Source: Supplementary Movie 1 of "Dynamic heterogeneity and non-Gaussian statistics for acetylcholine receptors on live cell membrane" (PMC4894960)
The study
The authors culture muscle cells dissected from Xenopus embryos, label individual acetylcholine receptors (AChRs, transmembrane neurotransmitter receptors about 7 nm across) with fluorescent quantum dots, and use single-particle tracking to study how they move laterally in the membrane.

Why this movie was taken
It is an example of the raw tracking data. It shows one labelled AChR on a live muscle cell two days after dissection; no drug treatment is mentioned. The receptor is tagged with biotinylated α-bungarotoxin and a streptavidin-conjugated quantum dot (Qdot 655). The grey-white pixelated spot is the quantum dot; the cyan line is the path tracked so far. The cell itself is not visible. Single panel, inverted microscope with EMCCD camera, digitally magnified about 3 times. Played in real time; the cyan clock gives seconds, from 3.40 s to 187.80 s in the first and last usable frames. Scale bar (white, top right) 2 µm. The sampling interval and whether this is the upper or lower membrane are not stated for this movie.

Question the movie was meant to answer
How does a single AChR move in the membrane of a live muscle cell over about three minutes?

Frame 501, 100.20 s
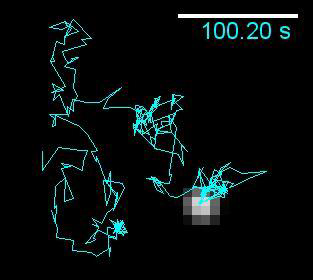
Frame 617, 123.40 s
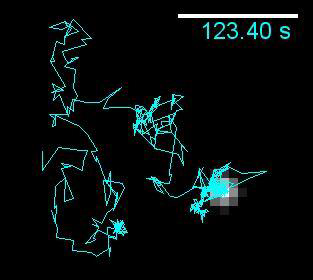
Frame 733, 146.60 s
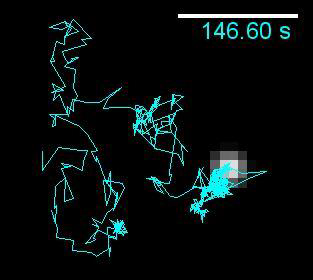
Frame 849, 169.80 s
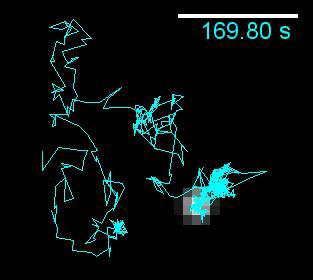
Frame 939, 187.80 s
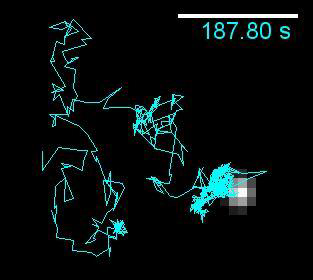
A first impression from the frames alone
The receptor hops back and forth between two lobes of one confinement region and slows again at an old site. Seen: from about 81 s the filled-in path becomes dumbbell-shaped. The receptor sits in the small knot at about 100-108 s, in the large lobe at about 112-150 s, near the small knot again at about 155-170 s, and is back in the large lobe by about 176 s. The second stay in the small knot adds almost no new ground. Re-occupying the same spot within about 0.2 µm after some 45 s also makes stage or cell drift an unlikely cause of the layout. Inference: the membrane here may hold two adjacent compartments or binding zones that last at least a minute, with rare passage between them. That is more structured than one corral or one tether. With only about four crossings, chance revisits in a small crowded patch remain possible.

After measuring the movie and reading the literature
Receptor revisits one end of its membrane patch
In the one movie available, a single receptor wandered for about 107 seconds in a membrane patch about 1 µm long and visited the same end twice, but simulations without any compartments do as much in about one run in six to nine, so two compartments are not shown.

What cannot be tested comes first. There is one receptor, one movie, two visits to the knot and four transitions; no membrane, actin or rapsyn image exists, and no other movie. No mechanism can be tested, and nothing here extends beyond this receptor.

The visits themselves are real. I re-tracked the quantum dot beneath the drawn path; a control hiding clean spots under the final ink recovered them to roughly 10-30 nm, and simulated pixel-locking is about 1 nm. The receptor was in the lower-left knot from 100 to about 108 s, the lobe to about 152 s, the knot to about 172 s, then the lobe. The two knot stays overlap, with medians 59 nm apart and 95% of second-stay positions within 3 display pixels of old ink.

Three parts of the description weaken. The neck is about as wide as the knot, so the shape is a lobe with a tail. The second stay added ink, mainly in the neck. And 'slows again at an old site' does not hold up. A pause at 104 s and another at 165 s have centres 16 nm apart, but the first lasts 1.2 s with posterior at most 0.66 and disappears under stricter settings. The four robust pauses are then at four places, the closest about 0.22 µm apart. I had reported a pause on both visits and withdraw that.

Do two wells explain the path better than one region? A second well gains 8.4 log-likelihood units. A harmonic single well never reached this (0 of 84), and a simulated two-well receptor did in 58 of 82, so the test can see wells. But a uniform elongated box with pauses reached it in 9 of 83 and 12 of 109, and fractional Brownian motion with the measured exponent and no compartment in 18 of 109. BIC prefers one well plus pauses by about 5 units. Two compartments are therefore possible, not shown.

The source paper cites this movie for confinement between bouts of motion, attributed to cortical actin, and proposes corrals of varied size. Figures 1, 2, 3, 5 and 6 are pooled and do not identify this track. The nearest paper opened shows a Kv2.1 channel hopping between two compartments over imaged actin; nicotinic receptors have been analysed for stopping at earlier sites.

I conclude, at about 0.65, that this is ordinary intermittent diffusion in an irregular region. Tracking several receptors through the same patch with actin imaged would decide.

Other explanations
1. Two adjacent compartments with rare passage, about 0.2. For: gain of 8.4 beats every harmonic-well simulation (0 of 84) and 83-89% of structureless simulations. Against: 18 of 109 fractional and 12 of 109 box simulations equal it; BIC prefers one well plus pause by about 5; no narrower neck; 4 transitions.
2. A specific sticky site in the knot, about 0.05. For: two pauses centred 16 nm apart and 60 s apart; as close in 2 of 84 and 2 of 83 simulations, then 5 of 109 with nearly the same settings. Against: statistic chosen after seeing the data; disappears in 13 of 20 threshold and duration settings, where the closest pauses are about 0.22 µm apart.
3. Membrane fold projected in 2D, about 0.07. Not testable: no membrane image.
4. Drift or tracking artefact, about 0.03. Against: stuck dots move under 24 nm in 200 s (not this cell); masked-spot control; simulated pixel-locking about 1 nm. Cell drift itself is not measured. Distances may be off by 10-20% (133 nm pixels in Methods; the on-screen bar suggests about 0.15 µm).

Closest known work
PMC5500227 (opened in part), nearest: Kv channels over super-resolved actin in HEK cells. Fig. 2b legend: a Kv2.1 trajectory 'hopping between two compartments'; the text reports increased probability of returning to the site just left, and immobilizations. Same: hopping, returns, pauses. Different: channel, cell, actin imaged. Left as new: only that one AChR in Xenopus muscle revisited one end of a patch after about 45 s, if that counts as structure.
PMC6086833 (opened in part): nicotinic AChR, mammalian line; recurrence analysis of whether a molecule stops where it had been; nearly all tracks alternate free motion with sojourns of about 36 nm radius. Same: receptor, pauses, recurrence. Different: 10 ms frames and ms sojourns.
PMC2714859 (opened in part): QD-AChR in Xenopus muscle; the trap is discrete foci. Same: cell, label. Different: clusters; no return found in the passages read.
PMC2901346 (opened in part): QD alpha7-AChR confinement near synapses in neurons; no site return found in the passages read.
PMC8394669 (abstract opening only): recurrence-matrix detection of trapping in single trajectories.

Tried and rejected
Against my own reading: harmonic one-well null rejected (0 of 84); static two-Gaussian occupancy beats one (BIC -402 vs -354), set aside because it ignores time correlation; valley depth p 0.067. Without a separate pause state the HMMs favour two wells slightly (-918.1 vs -914.5). An earlier model set ranked one centre with mobile and slow states best (-942.5; two centres with different D -926.9; three centres -936.0).
Claims I dropped: that the receptor paused in the knot on both visits, after the robustness scan.
Bootstraps of 8-9 runs were too small and were repeated with 82-84 and 109. An ink count distorted by the overlying spot was replaced.
Not done: obstructed-diffusion null, fractional motion with pauses, odd-numbered timepoints, direct measurement of cell drift.

